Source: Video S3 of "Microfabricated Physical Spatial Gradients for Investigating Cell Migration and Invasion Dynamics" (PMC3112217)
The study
The authors build PDMS-on-glass microchannels in which a large channel (15 µm wide, 10 µm high) joins a small one (4 µm wide, 10 µm high) through a tapered junction. They film single cells of three types (bovine aortic endothelial cells, MCF-10A and MDA-MB-231) to ask how migrating cells respond to a change in confinement. Taper angles in the device range from 1 to 40 degrees.

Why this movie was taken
It is an example of a bovine aortic endothelial cell (BAEC, primary culture, no drug treatment described) in one channel. It is label-free transmitted-light timelapse with a 10× objective, at 37°C; there is no fluorescent marker. Single panel: the channel runs horizontally, large channel on the left, taper right of centre, small channel on the right. Cells are loaded on the large-channel side. The methods give 2.88 min per frame; playback is 10,000 times real time (1 s of video is 2.78 h). No clock or scale bar is printed; the 15 µm channel width can serve as scale. The taper angle of this channel is not stated.

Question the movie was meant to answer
How does a cell migrating in the large channel behave when it meets the tapered region?

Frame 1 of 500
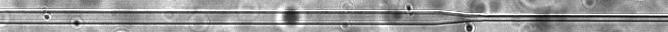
The system is a single bovine aortic endothelial cell and the walls that confine it. In the vessel, endothelial cells line the wall as a flat sheet; when isolated, they crawl. Rac- and Arp2/3-driven actin polymerisation pushes a lamellipodium forward, integrin adhesions grip the substrate, and RhoA-driven myosin II contraction draws up the rear. In a 15 µm channel, a spread cell would probably touch both side walls, leaving it two directions to choose from: onward or back.

The taper tests that choice. To enter the 4 µm channel, the cell must narrow its leading edge, rearrange its cortex and stress fibres, and finally squeeze its nucleus, usually the stiffest and bulkiest part. Because the height stays at 10 µm, the nucleus could deform by elongating rather than by shrinking. The cell might therefore pass through, stall, or repolarise and retreat.

At the start, no cell is engaging the constriction: the close-up shows the taper lumen without a cell margin, nucleus or protrusion. I cannot identify a cell confidently in the large channel either; the blurred dark spot there is probably out-of-focus material, since it lacks a spread cell body. The migrating cell has probably yet to arrive from the loading side.

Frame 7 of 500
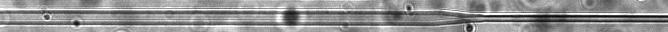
No cell has yet engaged the taper, and none has visibly entered the large channel during these roughly 17 minutes. The lumen shows no advancing margin, ruffling lamellipodium or nucleus. The extra lines along the walls appear in a single step over the whole channel length and then persist, so they reflect a focus shift rather than a cell spreading along the walls.

The blurred dark spot stays in place and keeps its shape. In other work, isolated endothelial cells often crawl at tens of micrometres per hour, so a migrating cell could have covered about half a channel width or more in this time. Its immobility fits the earlier reading of out-of-focus material, although a stationary object alone cannot rule out a paused cell. The constriction is therefore still untested, and the cell is probably still outside the field on the loading side.

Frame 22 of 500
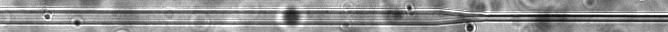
No cell has reached the taper in these roughly 43 minutes, and its lumen still holds no cell margin or nucleus. The one candidate for activity is far upstream, near the loading end. There, faint granular texture appears beside a small round body and along the adjacent wall about halfway through the interval, then persists, reaching only a few micrometres toward the taper. It could be the thin front of an endothelial cell arriving from the loading side, since a lamellipodium is mostly a flat actin sheet with little contrast and would show before the thicker nuclear region. But no continuous edge advances, so diffraction around the round body remains an alternative.

The round body itself is probably debris: it stays put, does not spread, and is about half the channel width, small for a whole endothelial cell. If a cell is entering, its front should next move past this body, followed by a thicker cell body.

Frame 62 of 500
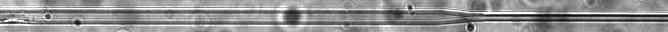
The endothelial cell is now entering the large channel from the loading side and crawling toward the taper. After about three quarters of an hour with no clear advance, faint low-contrast texture rises at the field edge, and then a thicker process appears along one side wall. Over the next 35-40 minutes it lengthens into a tapered, refractile front reaching roughly 45 µm in, with thicker cell material following. That is about 50 µm/h, plausible for an isolated endothelial cell.

Actin polymerisation probably drives this front, with new integrin adhesions holding each advance; the faint texture that came first could be its thin lamellipodium. Its wall-hugging course suggests that the cell is using the side wall or corner as adhesive support. No nucleus or rear is discernible yet.

The front is still short of the small round body, so the texture I noted beside that body was not the arriving cell. The taper lies about 500 µm ahead, too far for direct contact, so the cell's present shape reflects the 15 µm channel alone.

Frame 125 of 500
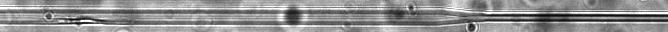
The endothelial cell crawls fully into the large channel, then stalls well before the taper. Over about two hours its thick, refractile body, probably the nuclear region, moves roughly 100 µm along the same side wall, close to 50 µm/h. The cell stretches to about 60 µm, then shortens as the rear comes into view and catches up. This fits front protrusion followed by myosin-driven rear retraction. It occupies only part of the channel width, so my expectation that it would span both walls looks wrong here.

During the last hour the body slips back about 10 µm and the cell lengthens rearward, suggesting weakened polarity. A small refractile structure appears behind it and advances at about 60 µm/h; by the end it can no longer be distinguished from the cell's rear. It could be a second cell or fragment making contact, or a long trailing process being reeled in; in that case tension between the two ends might also explain why the body slips back. The taper, still about 400 µm ahead, cannot have caused the stall by contact.

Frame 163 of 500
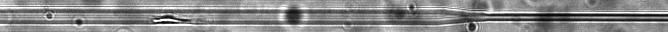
The endothelial cell recovers from its stall and resumes persistent migration toward the taper, its thick body advancing about 110 µm in 110 minutes, near 60 µm/h on average. The renewed advance begins with rear release: the trailing end shortens, stays for a time beside a dark round body at the wall, then comes free and leaves that body behind. Myosin II contraction and adhesion disassembly probably drive this detachment. The dark body sat at this same place before the cell arrived, so it is a fixed object, and the cell has shed nothing there. It may have offered the tail a place to stick. No second cell separates, which weakens that earlier alternative.

Once free, the cell flattens into a lower-contrast, granular shape reaching toward mid-channel and extends a thin front. Its body then gathers into a compact, refractile mass and makes its fastest advance, roughly 100 µm/h, consistent with the nucleus and rear catching up behind newly anchored protrusion. The front remains nearly 300 µm short of the taper, so these speed changes reflect the cell's own protrusion-retraction cycle, without contact with the constriction.

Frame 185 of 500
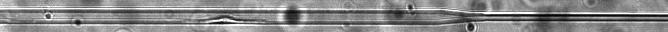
The endothelial cell completes another crawl cycle in the straight channel, its thick body advancing about 70 µm in 63 minutes, but it has not met the taper. The thin front first extends along the side wall while the body moves little. The body then surges at roughly 130 µm/h, and the trailing end follows as the cell shortens, consistent with adhesion release and myosin II contraction pulling the rear toward an anchored front.

The shortened cell broadens and sends granular, low-contrast material toward the opposite wall, probably ruffling lamellipodium exploring the channel width. That side extension does not last. In the final 10-15 minutes the body nearly stops while a thin wall-hugging process lengthens ahead and the rear draws out again, suggesting that protrusion is outpacing body movement.

The front remains about 220 µm short of the taper, so this reshaping still needs no contact with the constriction. The round body upstream stays put after the cell's passage, supporting debris.

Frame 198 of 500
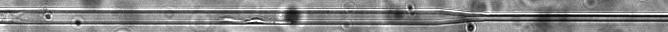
The endothelial cell turns the protrusion from the last note into body movement, still within the straight channel. Over about 37 minutes its thick region advances roughly 40 µm, near 60 µm/h, and its rear about as far, while the front gains roughly 25 µm. The front barely moves at first, then lengthens along the side wall as the body flattens into a thin, granular strip. The rear next draws in to a compact, refractile tip and follows, and by the end a thick, probably nuclear, mass has gathered again. Anchored front adhesions, rear adhesion release and myosin II contraction would explain this order. Here front and rear movements overlap, so the cycle is less strictly stepwise than before.

The front now lies beside the out-of-focus spot, which obscures its tip, about 190 µm short of the taper. Granular texture also strengthens at the loading end; it could be a second cell arriving, but no clear margin is visible yet.

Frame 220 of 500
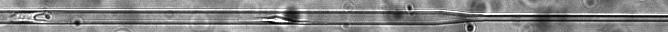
The leading endothelial cell mainly draws in its rear, while a second cell enters behind it. Over about 63 minutes, the first cell's trailing end advances roughly 50 µm, but its thick, probably nuclear, region only 30-35 µm, so the cell shortens against the side wall. Rear adhesion release and myosin II contraction would explain this. The rear then nearly stops in the last 10-15 minutes, as a thin front becomes discernible just beyond the out-of-focus spot, still about 165 µm short of the taper.

At the loading end, the granular texture resolves into a second cell, whose rear comes into view as its front advances about 20 µm toward the small round body. It fills much more of the channel width than the first cell. Its front margin looks concave, with refractile edges reaching ahead, perhaps because protrusions advance faster along the side walls or corners. By the end these edges reach either side of the round body. One-sided wall-hugging is therefore not imposed by this channel. The cells remain over 250 µm apart, so the first is not being pushed by contact.

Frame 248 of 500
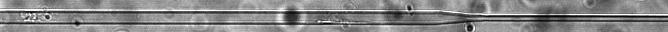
The leading endothelial cell goes through its longest stretch-and-recoil cycle so far, advancing its body about 65 µm in 81 minutes, near 50 µm/h. In the first half hour its front extends about 30 µm further beyond the out-of-focus spot while the tail stays anchored behind, drawing the cell into a thin strip roughly 105 µm long. The thick region then re-forms ahead of the spot. The tail retracts to a small refractile tip and follows at about 120 µm/h, while the front slows, leaving a cell about 60 µm long. Late adhesion release, with myosin II contraction and stored tension, would explain this recoil. The front is still about 90 µm short of the taper.

The second cell collapses where it met the small round body. About a quarter of an hour in, it loses its smooth refractile outline within some 15-20 minutes, its rear draws in several micrometres, and it becomes a cluster of granules that then hardly shifts. Loss of refractility followed by stillness suggests that the cell is dying or dead, although label-free contrast cannot prove it.

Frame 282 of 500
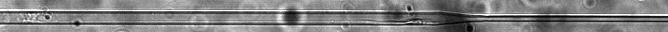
The leading endothelial cell now brings its front to the mouth of the taper, the first time it could sense the constriction directly. Over 98 minutes its thick, probably nuclear, region advances about 110 µm, near 70 µm/h and faster than in the last cycle, with no sign of slowing as the taper nears. The cell shortens and thickens, then its tail stays nearly fixed for about half an hour while the body moves ahead. The main refractile rear then follows quickly, still joined to a thin strand stretched some 50 µm back along the wall. Late adhesion release and myosin II contraction again fit this order, with the strand the last part to let go.

A refractile tip follows the same side wall to where it begins to angle inward; a drifting out-of-focus shadow could hide anything thinner ahead. The cell is still narrower than the lumen there, and its body lies about 25 µm behind, so the nucleus has not been squeezed.

The second cell makes no advance, and its granules stay almost fixed at the round body, as expected if it is dead.

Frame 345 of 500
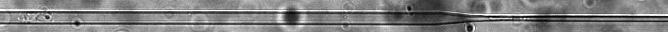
The endothelial cell answers the question: it passes through the taper into the 4 µm channel without reversing, but its bulky part pauses on the way. It first stretches to about 90 µm, its front in the narrowing lumen while a refractile tail stays on the side wall behind. The tail releases and is drawn in at about 75 µm/h, and the body leaves that wall and gathers into a compact, dark-bordered oval about halfway down the taper. The oval's forward margin then gains only about 6 µm in 50-55 minutes, where the lumen is 9-10 µm wide, while its rear keeps closing up and fine texture, probably a thin front, reaches the narrow mouth. The oval is probably the nuclear region; the nucleus is often what limits passage through small gaps [PMC4567073].

It then narrows and follows, and the cell becomes a slender, refractile strip travelling at 45-50 µm/h. Its rear clears the narrowing near the end, leaving a thick region about 50 µm long. Overall the body advances roughly 120 µm in three hours, about 40 µm/h, slower than the approach largely because of the pause. Traction from the anchored front and myosin II contraction at the rear probably push and pull it through.

The second cell's remains stay in place, so it did not push the first.

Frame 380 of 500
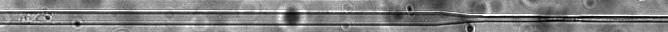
The endothelial cell keeps migrating inside the 4 µm channel instead of stalling or turning back. Over about 100 minutes, the rear of its slender, refractile body advances roughly 65 µm, near 40 µm/h, about its average pace through the taper. The rear moves at about 45 µm/h in the first half hour, slows to roughly 25 µm/h as the body crosses the out-of-focus shadow, and then picks up again. The rear is now well clear of the taper, leaving no visible tail behind.

The thick body stays about 50 µm long, without the obvious stretch-and-recoil of the wide channel. Toward the end, though, a faint beaded line becomes discernible some 40-50 µm ahead of it, probably a thin front process, so the whole cell is longer than its body. Confinement by opposing walls probably keeps protrusion, adhesion and myosin II contraction aligned along one axis. The nucleus is presumably still held narrow, but it remains unresolved.

The second cell's granules stay fixed at the round body, so the leader travels without a follower in contact.

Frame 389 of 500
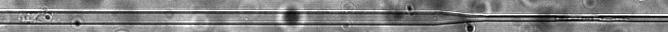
The endothelial cell's body keeps advancing in the 4 µm channel while a long, thin front process loses its hold and withdraws. At first a faint beaded line reaches about 90-100 µm ahead of the thick body, more than the body's own length. About two-thirds of the way through the 26 minutes its end condenses into a refractile tip, which travels back toward the body by some 20-25 µm in the last 10 minutes, while the process thickens behind it. By the end the discernible cell is about 90 µm long, but this reflects a process becoming visible as it shortens, and its tip is moving backward.

The rear advances roughly 20 µm over the same time, fastest in the first 10-15 minutes, and granules in the body move steadily forward. The front's adhesions probably failed at the tip, so that tension and myosin II contraction reeled the process in. This resembles the tail retractions of the wide channel, here at the leading end, so my suggestion that confinement suppresses stretch-and-recoil now looks too strong.

The second cell's granules remain fixed.

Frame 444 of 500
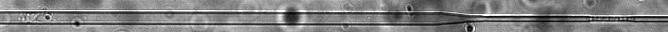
The endothelial cell slows in the 4 µm channel and finally halts, as its front processes repeatedly reach ahead and are lost. The withdrawing process from the last note is fully drawn in within about 20 minutes. The cell reaches ahead again at about 40-50 minutes, and once more by about 100 minutes, when the process extends some 40 µm. That one too condenses into a refractile tip and retracts to the body over the next 20-25 minutes.

Granules in the body nevertheless move steadily forward at about 20 µm/h for the first two hours, so the cell does translate between these failures. Its rear follows for about an hour, then stays put for another hour as the cell stretches. As the second retraction ends, the granules jerk back about 5 µm; the rear then comes forward, and by the end the body has nearly stopped. Overall the rear gains roughly 40-45 µm, but the front only about 10 µm, leaving a compact, beaded cell about 60 µm long that seems to fill the lumen. Protrusions are probably adhering too weakly to hold against myosin II tension; the late jerk fits release of a loaded front.

The second cell's granules stay fixed, so it plays no part in this.

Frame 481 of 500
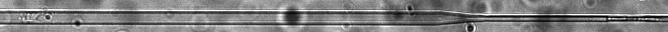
The endothelial cell recovers from its slow phase and migrates onward in the 4 µm channel, and this time its forward reach persists. For the first 35 minutes or so the front holds still and the rear creeps only a few micrometres. Refractile material then appears about 20 µm ahead within roughly 20 minutes, becomes continuous with the body, and extends to the field edge. The rear follows, at about 20 µm/h over the last 50 minutes against 5 µm/h or so before, gaining roughly 20-25 µm overall.

Because the front outruns the rear, the cell lengthens from about 55 µm to at least 70 µm, its true tip now probably out of view. Firmer front adhesion, with myosin II contraction drawing up the rear, would explain why this protrusion succeeds. The earlier slowdown was therefore a pause rather than a lasting arrest by confinement.

The second cell stays granular and stalled at the round body, so only one cell has tested the taper.

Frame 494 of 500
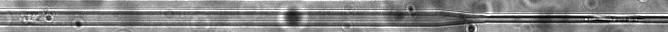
The endothelial cell reverses inside the 4 µm channel, moving back toward the taper for the first time since it passed through. For the first 10 minutes or so it still creeps forward, while the far process withdraws from the field edge. Granules in the body, which mark the bulk cytoplasm, then turn round within one or two frames and travel about 14 µm toward the taper in the remaining 26 minutes, near 30-35 µm/h. The former rear extends ahead of them by about 30 µm, first as an oblique refractile margin across the lumen, then as granular material, leaving a cell about 70 µm long.

Front adhesion probably failed, after which Rac-driven protrusion shifted to the old rear. Because the old rear extends while the whole body follows it, this is a repolarisation: elastic recoil would have drawn the rear and front together. A thin front could remain attached unseen on the far side. The last note's statement that the forward reach persists now looks premature.

The cell's nearest end is still about 130 µm beyond the taper, so contact with the taper did not trigger this. The second cell remains fixed at the round body.

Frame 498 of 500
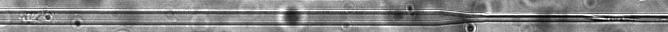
The endothelial cell keeps moving back toward the taper, confirming that the whole body has reversed. In these 11-12 minutes its internal granules travel about 7 µm in that direction, near 35 µm/h, the same pace as before and similar to its earlier forward speed in this channel. The taper-side end itself stays within a few micrometres of its earlier position, so the body is catching up with the new front. The oblique refractile margin, which lay within the granular taper-side part, shifts some 5-10 µm toward the taper until it lies near that end. Thicker cytoplasm, and perhaps the nucleus, is probably moving into the newly anchored protrusion.

This is the same order, front first and body next, as in the earlier forward cycles, now with the poles exchanged. The far end lags and has drawn in little, so the cell is still about 65-70 µm long and its old front may not be fully released. The taper lumen remains empty, about 130 µm from the cell, and the second cell stays fixed at the round body.

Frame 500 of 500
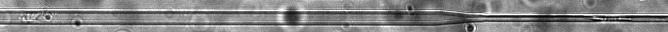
The endothelial cell is still moving back toward the taper when the movie ends. In these last six minutes its granules travel about another 4 µm in that direction, near 40 µm/h, and its far end begins to draw in, while the taper-side end with the oblique refractile margin stays in place. The cell is therefore shortening toward its new front, as expected when the old front, now the rear, releases and myosin II contraction pulls it up. Since the granules turned, the body has covered about 25 µm in some 43 minutes, so this is a sustained reversal over that time, although how far it would continue is unknown.

The taper lumen remains empty and the second cell stays fixed at the round body. The movie's answer rests on one cell: it passed from 15 µm to 4 µm without reversing at the taper, and its later pause and reversal arose over 100 µm inside the narrow channel. Whether sustained confinement contributed cannot be judged from this single example.

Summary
An endothelial cell crawls by pushing an actin-driven front forward, anchoring it through integrins, then releasing its rear and drawing it in with myosin II. Those molecular roles come from other work; this label-free movie shows only shape and position.

One cell entered the 15 µm channel by about 3 h and hugged one side wall. It stalled from about 5 to 6 h, recovered as its tail came free, and advanced in stretch-and-recoil cycles, mostly at 50-70 µm/h. Its front reached the taper by about 13.5 h. Over the next 3 h its body left the wall, paused for nearly an hour about halfway down the narrowing, then slimmed into the 4 µm channel. It travelled there at about 40 µm/h until 18 h, then at about 20 µm/h. Long front processes reached ahead and were lost twice, near 18.5 and 20.5 h. The body halted at about 21.3-22.2 h, moved on, and from about 23.2 h reversed, travelling some 25 µm back toward the taper by 24 h. A second cell entered near 10 h, met a small round body and broke up into fixed granules at about 11 h; it had probably died.

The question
In this movie, the cell meeting the taper enters and passes through without reversing. It reaches the mouth by frame 282. Between frames 282 and 345 it stretches, releases its wall-held tail and gathers into a compact, probably nuclear, bulge. The bulge's forward margin gains only about 6 µm over frames 297-315, where the lumen is 9-10 µm wide, and the cell then narrows into the small channel. Frames 345-380 show it continuing onward. The average through the taper, about 40 µm/h, was below the approach speed of about 70 µm/h, and the pause accounts for much of that. A slowing at the taper is therefore seen in this cell, although it also paused elsewhere.

The movie answers clearly for this cell, but only partly for the general question: it shows one passage, in a taper whose walls converge at roughly 10° in total. A companion movie of the same study (Video S4) shows another BAEC reach the taper and turn back, so both outcomes occur. The nucleus is unresolved, so its squeezing is inferred. The late reversal (from frame 485) began over 100 µm beyond the taper.

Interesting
First, the cell reversed after hours in the 4 µm channel, with its granules and its new front both moving back. I am confident of the reversal over its last 43 minutes, unsure of its cause. Repeated loss of front adhesion came before it and may have favoured repolarisation; sustained confinement is another possibility. Longer filming of many cells with a Rac activity reporter, comparing straight 4 and 15 µm channels, would test it.

Second, the compact bulge stopped in the taper while fine texture ahead reached the narrow mouth. The nucleus acting as a brake is the likely reason, but a pause in the cell's own crawl cycle could look the same. A nuclear label, with lamin A/C knockdown, would separate these.

Third, the front processes in the narrow channel extended far ahead, then condensed into a refractile tip and ran back to the body. The retraction is clear, weak front adhesion a guess. Paxillin imaging and varied fibronectin coating would test it.

